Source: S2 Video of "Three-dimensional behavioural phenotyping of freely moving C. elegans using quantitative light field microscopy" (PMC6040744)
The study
The authors put a microlens array on a standard upright microscope (10x/0.3 objective), so that one camera exposure holds many views of the sample. From these they estimate depth computationally and reconstruct a 3D midline of the worm, to measure posture and locomotion.

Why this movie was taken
It belongs to the description of the reconstruction method and the kinds of body shape it has to handle. Wild-type (N2) adult C. elegans move freely inside 0.25% agarose gel. The images are label-free and greyscale, with the microscope set up for differential interference contrast; each is an on-axis pinhole view, a single perspective taken from the light field. The movie shows excerpts of longer time-lapse recordings. Recordings were captured at 100 frames per second and down-sampled to 20 for analysis. The printed clock is in seconds (0.00 in the first frame, 40.60 in the last) and may jump or restart between excerpts. The stated field of view is about 1.3 mm x 1.3 mm; there is no scale bar.

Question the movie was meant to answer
What body postures does the worm adopt while moving in the gel, as seen from this single view direction?

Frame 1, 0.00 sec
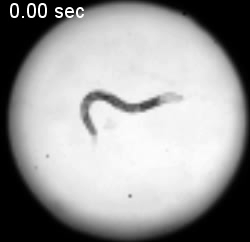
The system is a wild-type adult nematode burrowing through soft gel, with a muscular body wall pulling against a pressurised, elastic cuticle. Four longitudinal muscle quadrants run along the body. From other work, cholinergic motor neurons contract one side while GABAergic neurons relax the opposite side, and proprioceptive coupling helps pass each bend to the next segment, so the wave pushes against the surroundings and drives the animal. On an agar plate the worm lies on its side, and dorsoventral bends stay in the plane. Within gel it can roll and bend in depth, so the experiment asks which postures it adopts, although this view records only their projection.

The worm now holds an asymmetric undulation, with a shallow bend in the anterior half and a much tighter, opposite bend toward the tail, so contraction probably alternates between opposite sides along the body. The blunt, pale end is most likely the head, where the translucent pharynx precedes the granule-rich, light-absorbing intestine; the other end narrows into a faint tail. The tail's faintness could come from its thinness, or from tilt out of focus. One frame cannot show whether the wave is travelling forward or backward, or whether the worm is paused.

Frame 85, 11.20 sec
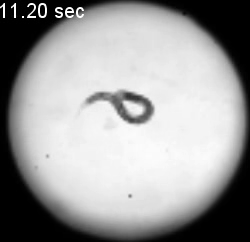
The worm makes a forward run, reverses in two bouts, and then makes a deep turn that reorients its head. At first it advances with the pale end leading, while its bends stay nearly fixed in the gel and the body slides through them. That is a wave travelling head to tail with little slip, and it supports the head assignment. By 5.60 s the worm has backed along the same track. It backs a little more, then slips forward by about a tenth of its length between roughly 6.2 and 7.0 s while its head sweeps sideways. It then backs further and bends its head the opposite way by about 9.1 s, while the tail is still lengthening, so steering begins before forward drive returns. The body then moves forward again, and the anterior half closes into a loop with the head crossing or touching the midbody.

In freely crawling worms, AVA-type command interneurons drive reversals, and head motor neurons such as SMD and RIV bias the following omega turn ventrally. A similar sequence probably operates here, but the loop's ventral or dorsal side is unresolved. In this projection, the overlap could be contact or passage at a different depth.

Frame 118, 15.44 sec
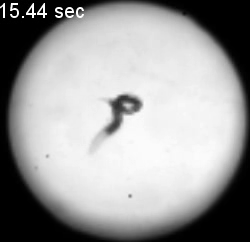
The worm completes its deep turn by driving its head past its own body. It hesitates first: the intestine's front edge edges forward and slips back, with the tail moving in step, so the whole body shuttles briefly while the loop holds. Between about 13.3 and 14.1 s forward drive takes over. The pale pharyngeal region, then dark intestine, emerge beyond the crossing as the tail is drawn toward it.

Because the anterior passes across the trunk undeflected, passage at a different depth now looks more likely than blocked contact, as in a coil with some helical pitch. Deep self-crossing "delta" turns are also known on agar, however. The emerging neck bends opposite to the loop, so alternating head-to-tail undulation is probably resuming on a strongly changed heading.

The loop shrinks rather than staying fixed like the earlier bends. The body may be pulling sideways through soft gel, or the loop may be tilting in depth.

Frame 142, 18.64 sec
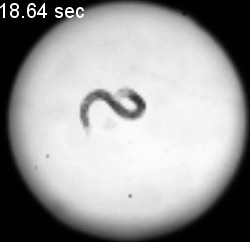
The worm abandons its escape from the coil and reverses. The head pushes out slightly further until about 16.04 s, while the tail also lengthens on the other side. The pharyngeal region and anterior intestine are then drawn back toward the crossing as the tail leads out and bends into an arc. Between 17.04 and 18.12 s that arc stays almost fixed while the trunk feeds through it, so the gel supports a bend wave passing tail to head with little slip. In crawling worms, AVA-type command neurons and A-type motor neurons drive such backing, and probably do so here.

My previous note was premature: forward undulation on the new heading did not last.

By 18.64 s the head has withdrawn past the crossing and curls beside the midbody, leaving an S-shape. The loop, almost closed in projection, opens within about half a second. Release of the threaded neck may let the coil widen, but a roll or tilt that turns it toward the viewer would look similar.

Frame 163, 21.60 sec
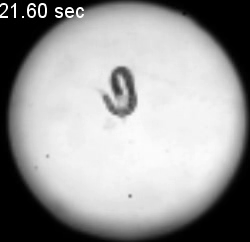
The worm switches back to forward movement and winds itself into a second deep coil. From 18.64 to about 20.2 s, its tail is drawn in along the arc it had made while backing, as the dark anterior intestine rounds a new bend behind the head. The bend at the base of the loop hardly shifts while the trunk feeds through it, so the gel is again supporting propulsion with little slip.

The new head bend curves the same way as the loop. Once the tail's opposite bend has been pulled straight, nearly the whole body curves to one side, so alternating undulation has given way to sustained one-sided contraction, probably a prolonged omega-like turn with extended head motor drive.

Progress nearly stalls from 20.24 to 20.80 s, then resumes. By 21.60 s the pale pharyngeal region lies across the posterior trunk, with a faint tip apparently just beyond it. This crossing again favours passage at another depth, though one view cannot exclude contact.

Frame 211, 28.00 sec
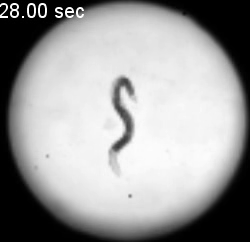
The worm completes the second deep turn and resumes forward undulation, this time drawing its whole body out of the coil. The head emerges beyond the trunk by 22.68 s, still curving with the loop. The intestine's front edge then advances slowly until about 24.8 s before quickening as alternating bends return. The head swings opposite to the loop, and by 28.00 s it has bent back again, so the sustained one-sided contraction has ended.

The first neck bend stays almost fixed in the gel from about 24.8 s while the body slides through it, becoming a midbody bend. That is a head-to-tail wave with little slip. In crawling worms, AVB-type command neurons and B-type motor neurons sustain such drive, with proprioception passing bends backward; the same probably applies here.

The tail slips through the crossing without visibly deflecting the neck, again favouring separation in depth. The old loop persists as a posterior hook, shifting slightly forward late on, perhaps through gel yielding or tilt.

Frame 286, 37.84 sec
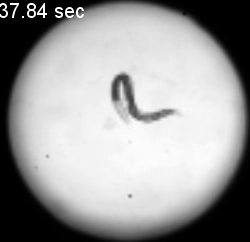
The worm alternates between forward and backward drive, using a reversal to change course and then beginning a longer retreat. It nearly holds until about 28.8 s, then backs by roughly a fifth of its body length until about 30.1 s, straightening the earlier head bend. It then advances, but the head turns the other way, cutting a new path. Nearly identical postures at 33.04 and 34.64 s suggest a pause. Backing resumes at about 35 s: the tail lengthens beyond the posterior hook, then forms an opposite bend by 37.84 s, while the head retraces the trunk's track up to the hook. That is a tail-to-head wave with fairly little slip. AVA-type and AVB-type command circuits probably compete here, as in crawling worms, with the head circuit setting each new heading.

The hook shifts headward during advance and tailward during backing. This direction dependence favours slip or gel yielding over tilt alone. The forward run in my previous note was soon interrupted. The hairpin brings head and trunk close together, but contact is unresolved.

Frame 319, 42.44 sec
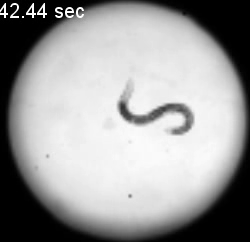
The worm sustains its retreat, drawing its head out of the hairpin and sending new bends forward from the tail. Backing is fastest at first: by 38.68 s the front of the intestine has travelled the length of the hairpin's outer limb and rounded its apex, leaving only the pale pharyngeal region curled over. Retreat then goes in steps, with a hold between about 39.2 and 40.0 s and a slight advance near 41.3 s before the head withdraws further.

The hairpin disappears as the head slides out of it and straightens. The opposite bend that the tail had formed behind it stays nearly fixed in the gel while the trunk feeds backward through it, so that bend shifts from the posterior body toward the neck. Behind it, the tail deepens a further bend of opposite sign, producing the present S-shape. In crawling worms, A-type motor neurons can generate reversal rhythms themselves under AVA control (PMC5780044); they probably drive the tail bend here.

The head meanwhile swings across to the opposite side, now curving the same way as the bend behind it. That could prepare another turn, but forward movement has not resumed. The open, uncrossed posture makes this midline simpler to trace, though depth remains unresolved.

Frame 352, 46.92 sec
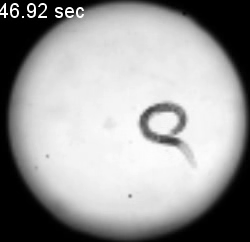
The worm ends its long retreat with a third deep turn, and this one is the clearest reversal-then-turn sequence so far. Until about 44.5 s the body feeds backward through the nearly fixed posterior bend, while the tail pushes out and starts a new opposite hook. The head swings across and straightens.

By 45.32 s the tail has almost stopped, but the head has curled sharply toward it, so steering starts before forward thrust. Forward drive then draws the tail back along its own arc as the head crosses it by 46.16 s. The pharyngeal region is clear by 46.92 s and bends opposite to the loop, so undulation is probably resuming on a new heading. In crawling worms, the AVA-driven state gives way to RIV/SMD-biased head turning and then AVB-driven advance, which fits this order.

The turn went opposite to the head swing I suggested might prepare it. The tail was withdrawing during the crossing, so grazing contact remains possible.

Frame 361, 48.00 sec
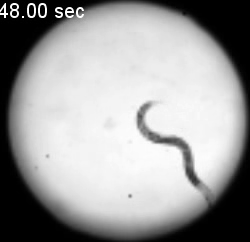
The worm turns its third deep turn into a forward run, drawing its tail out of the coil and leaving on the new heading. This confirms the resumption suggested in my last note. By 47.20 s the tail has cleared the trunk without visibly deflecting it, so any contact was light; separation in depth remains possible.

The neck bend opposite to the loop stays nearly fixed in the gel while dark intestine slides through it, becoming a midbody bend. The tail follows the old loop's arc, which shrinks to a posterior hook. New head bends alternate ahead: one curves with the loop, and by 48.00 s the tip turns back. AVB-driven B-type motor neurons probably propagate these bends, as in crawling worms.

Advance of the intestine's front edge slows to about half its initial rate, while the tail slows less. The anterior may be tilting in depth or slipping, which this projection cannot separate.

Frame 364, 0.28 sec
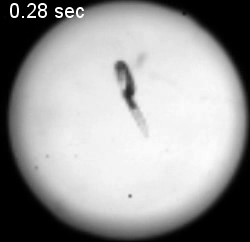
A new recording begins here, so the worm did not fold from its previous S-shape into this posture, and the animal may be a different one. It is holding a tight body fold seen nearly edge-on. The sharp boundary between pale pharyngeal region and granule-rich intestine again marks the head, which extends beyond a narrow, dark-tipped loop. The visible body is much shorter in outline than in the last excerpt, so much of the trunk probably runs toward or away from the viewer. Light crossing more intestine along such stretches, or through overlapping limbs, would explain the darkest parts. A faint blur beside the apex could be an out-of-focus tail or debris.

From 0.00 to 0.28 s the head and the front of the intestine hardly move, too brief an interval to distinguish a pause from slow movement. The fold is probably strong muscle bending in a plane tilted by body roll; a true bend out of the dorsoventral plane is also possible.

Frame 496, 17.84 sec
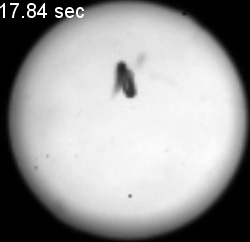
The worm shuttles along a bent track it has already made in the gel, backing and advancing about twice before its head takes a new course. By 2.92 s the head has been pulled back toward the fold and the tail trails out on the other side, a little further by 6.12 s. By 8.76 s the head is re-extended along nearly its original line, with the tail drawn in. The longest retreat follows: by 12.00 s the tail holds a fresh S-shape and only the pale pharyngeal region is left beyond the apex. The apex hardly moves while the trunk feeds through it both ways, so the gel holds that bend with little slip. AVA- and AVB-type command states probably alternate here.

During the last advance the front curls into a tight, dark loop, and by 17.84 s the head is hidden, probably pointing in depth. The persistently dark apex suggests trunk running along the viewing axis there.

The faint blur I thought might be the tail stays fixed, so it is debris.

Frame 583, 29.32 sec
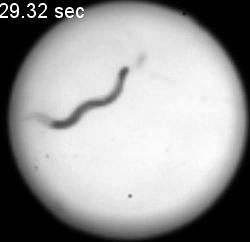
The worm ends its shuttling by turning back on itself in the fold and then running forward. By 19.72 s nearly the whole body is packed into a narrow coil, with the tail drawn in. A faint limb appears beside the coil by 21.56 s and lengthens without a break into the pale pharynx, clearly out by 23.44 s with dark intestine behind it, so this limb is the head. It slides out along the same arc that the tail had made while backing, almost filling the old track, so the softened gel may guide it.

Advance nearly halts from about 24 to 26.7 s while the head swings from side to side. The run then starts in earnest: the first neck bend stays almost fixed while the trunk slides through it, and the alternating head swings add new bends. Such a low-slip, head-to-tail wave probably reflects AVB and B-type motor neuron drive. The intestine's front now moves at about 0.1 mm/s in projection, through true acceleration, leveling into the image plane, or both.

The trunk lightens as it uncoils, supporting the idea that overlap and depth-directed stretches made the coil dark. The rear still ends bluntly, so the tail probably remains tilted in depth.

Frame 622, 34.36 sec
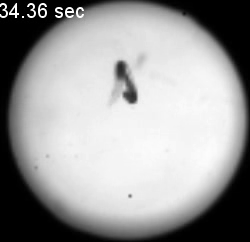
The worm abandons its forward run and backs into the old fold in three bouts separated by near-holds. The front of the intestine retreats quickly until about 31.16 s, pauses or edges slightly forward by 32.00 s, retreats again by 32.76 s, barely moves by 33.56 s, then withdraws almost to the apex by 34.36 s. The head bends first one way, then the other, so steering continues even as net retreat stalls. AVA-driven backing is probably interrupted by weak or brief AVB-driven forward drive.

The apex stays nearly fixed while the trunk feeds backward around it, so the gel again supports low-slip propulsion. The tail end, blunt at 29.32 s, leads out into a second limb. That limb soon gains little projected length although body keeps entering; instead its far end darkens and broadens into a hook. The posterior is therefore probably bending into depth, overlapping itself, or both, which fits my earlier suggestion of a depth-tilted tail.

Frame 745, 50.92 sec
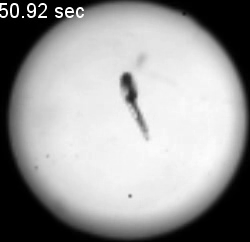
The worm completes its retreat, then winds into a new coil and shuttles through it. By 37.32 s the head has been drawn around to the old apex, with pale pharynx leading into a kinked intestine. The posterior has straightened into a long limb that still ends in a dark blob. That gain in projected length supports the idea that the rear had been bent or tilted in depth, and its end probably still is.

Forward drive and deep head bending then close the anterior into a ring slightly behind the old apex by about 39.9 s, as the tail limb is drawn in. A blunt, pale limb sharply bounded by intestine, the head, leaves the ring at about 40.2 to 41.3 s and again at about 47.5 to 49.1 s. Between these bouts, and again from about 49.8 s, a fine, tapering, granular limb, the tail, lies along the same line. While the tail is out around 44 s, the pale pharynx can be seen inside the ring. The worm therefore advances and backs through the coil twice, probably as AVB- and AVA-type states alternate, sending head and tail in turn along one track. The order of the stacked limbs in depth stays unresolved.

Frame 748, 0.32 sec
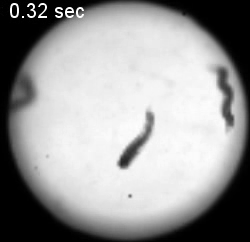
A new recording begins here, with three worms in the gel, so the earlier coil and shuttling do not continue into these postures. The central worm shows a shallow S-bend, but its projected body is short for an adult and one end stops as a blunt, dark stump. More trunk probably continues along the viewing axis there, because light crossing intestine lengthwise would be strongly absorbed.

Over 0.28 s that stump hardly moves. At the opposite end, dark granular intestine extends further and the faint tip beyond it shifts sideways. Muscle contraction may be drawing the body out of depth along its bend, or that end may be levelling into the image plane. Its head-tail identity, and so its direction of travel, is uncertain.

A second worm near the field edge holds several close alternating bends, perhaps an undulation foreshortened by tilt. A third, blurred and only partly in view, shows a single bend, probably at another depth. Neither visibly moves, but this interval is too brief to call them paused.

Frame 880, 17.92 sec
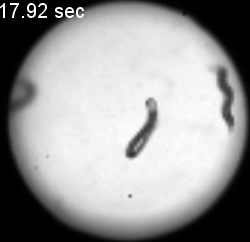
The central worm backs up, then drives its head around into a deep fold that doubles its body alongside itself. By 3.04 s the tail side has lengthened and the front of the intestine has drawn back, exposing the pale pharyngeal region where the dark stump had been. This resolves the earlier uncertainty: the stump is the anterior side, with the head probably hidden in depth or folded under the trunk at first.

By 6.20 s the head has turned back beside the trunk, and dark intestine follows while the tail is drawn in. Progress is not steady. The tail pushes out again at about 8.9 to 9.4 s; the head first reaches past the trunk bend along the tail's own track at about 10.2 to 10.7 s; it withdraws as the tail reappears at 11.3 s, and emerges again by 12.04 s. AVB-type forward drive is probably interrupted by brief AVA-type backing. The apex creeps outward by no more than about a body width while body passes around it both ways, indicating fairly low slip. The narrow fold suggests strong one-sided contraction seen obliquely. Little net advance follows 14.72 s; the shortened, dark-rimmed head probably curls or tilts in depth.

Both neighbours change bends and largely recover them, so they are active without visibly travelling far.

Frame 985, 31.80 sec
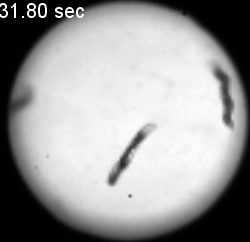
The central worm keeps shuttling through its fold rather than travelling on, sending head and tail out in turn. From about 18.6 to 19.6 s it pushes its anterior a little further out, with the rounded head apparently seen end-on, and slips back by 20.04 s. The pharynx is then drawn down beside the trunk. By 22.44 s it has left its old position, and by about 23.3 s a tapering, granular limb, the tail, extends close to where the head had been. By 24.84 s the pale pharyngeal region reaches out again as the tail is drawn in. After a short withdrawal near 26.2 s it bends at the neck by 27.00 s, and dark intestine follows it by 29.40 s, nearly restoring the earlier anterior curl. AVA-driven backing probably alternates with AVB-driven advance here.

From about 30.7 s the worm backs again. The curl straightens and the head draws back while a tapering limb slides out beyond the dark apex. With the pharynx in view at the other end, this limb is the tail, now leaving the fold on a new line. Its end has darkened by 31.80 s, which suggests it bends into depth. Earlier, at the first withdrawal, the apex itself moved outward by about a body width, so the gel may be yielding, or the trunk tilting.

The field-edge neighbour flattens its bends without leaving. The blurred worm withdraws almost out of view by 24.84 s, then partly returns.

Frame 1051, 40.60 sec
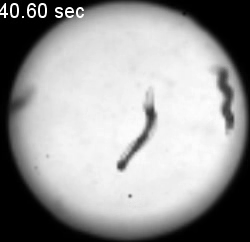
The central worm coils tightly, shifts within the coil, then drives its head out of it. From 31.80 to about 32.9 s the pale head curls back alongside the trunk, and by 33.40 s the tail that lay beyond the dark apex has been drawn in, shortening the projected outline by about 30%. Both changes fit forward drive with deep head bending. From 34.72 to 39.28 s the loop opens, narrows and reopens in nearly the same place, suggesting small shuttling movements or body roll without net travel.

From about 38.7 s the pale pharyngeal region lengthens inside the loop, its tip clears the bend at about 39.5 s, and by 40.60 s it reaches well beyond, with dark intestine following. This continuous advance identifies the limb as the head, probably under renewed AVB-type forward drive. The dark opposite end stays nearly fixed once the tail is in, so the gel again holds the bend, and the outline is still too short for a whole adult, so body probably still runs in depth there.

The field-edge neighbour deepens its alternating bends again, while the blurred worm narrows to a tapering limb; neither travels far.

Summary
A worm moves by passing muscle-driven bends along its body against gel that largely holds each bend in place. From other work, command interneurons set direction and head motor neurons steer.

In the first excerpt, the worm mixed runs, reversals and three deep turns. It looped by 11.20 s, backed out by 18.64 s, coiled again by 21.60 s and drew itself free by 28.00 s. A long, stepwise retreat ended in a third turn at about 45 to 47 s, then a forward run to 48.00 s. Bends usually stayed fixed while the trunk slid through them.

In the second, a worm seen nearly edge-on shuttled through a tight fold, then turned back on itself so that its head left along its tail's earlier track from about 22 s. It ran forward until about 29 s, backed into the fold by 34.36 s, and then advanced and backed through a coil until 50.92 s.

In the third, the central worm of three backed up, folded and shuttled, sending head and tail out in turn with little net travel. It coiled tightly by 33.40 s and was driving its head out again at 40.60 s. Both neighbours kept bending without travelling far.

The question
The movie answers this partly. Worms adopt shallow and S-shaped undulations (first excerpt, 0.00 and 28.00 s), a running wave with a posterior hook (48.00 s), hairpins (36.28 s), and self-crossing loops (11.20, 21.60 and 46.16 s). They also form narrow folds and stacked coils (second excerpt, 0.28 and 50.92 s) and shortened outlines with a dark, blunt end (third excerpt, 40.60 s).

The first excerpt shows projected shapes clearly. In the other two, overlap and probable depth-directed stretches hide parts of the body, so some postures are tentative. Following each limb through time identifies most of them as head or tail. One view cannot separate contact from crossing in depth, or bending from roll. Three excerpts cannot give posture frequencies.

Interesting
1. The head crosses the trunk without visibly deflecting it (first excerpt, 15.44, 22.68 and 46.16 s). Deep turns in gel may be shallow helices rather than flat coils, although self-crossing omega and delta turns also occur on flat agar (PMC5030097). Confidence is moderate. The 3D midlines could give separation at each crossing, and comparison with worms confined to a plane would show whether depth matters.

2. The head curls while the body is still backing or before the tail reverses direction (about 9.1 and 45.1 s). Steering may be engaged before forward drive begins. In crawling worms, RIV activity rises just before a post-reversal turn and falls before forward movement resumes (PMC7338056), which fits. These are two cases, so confidence is moderate. Calcium imaging of RIV, SMD, AVA and AVB with 3D tracking, plus silencing of RIV or SMD, could test the order in gel.

3. Worms repeatedly shuttle through the same fold, with head and tail using one track in turn (second excerpt, 0.28 to 17.84 s and 37 to 50.92 s; third, 6 to 30 s). In the second excerpt the emerging head almost exactly follows the arc its tail had made. A softened track may favour retracing, or command states may simply alternate. The behaviour is fairly certain in both excerpts, but its cause is unknown. Varying gel stiffness and tracking embedded beads would test whether the gel shapes it.

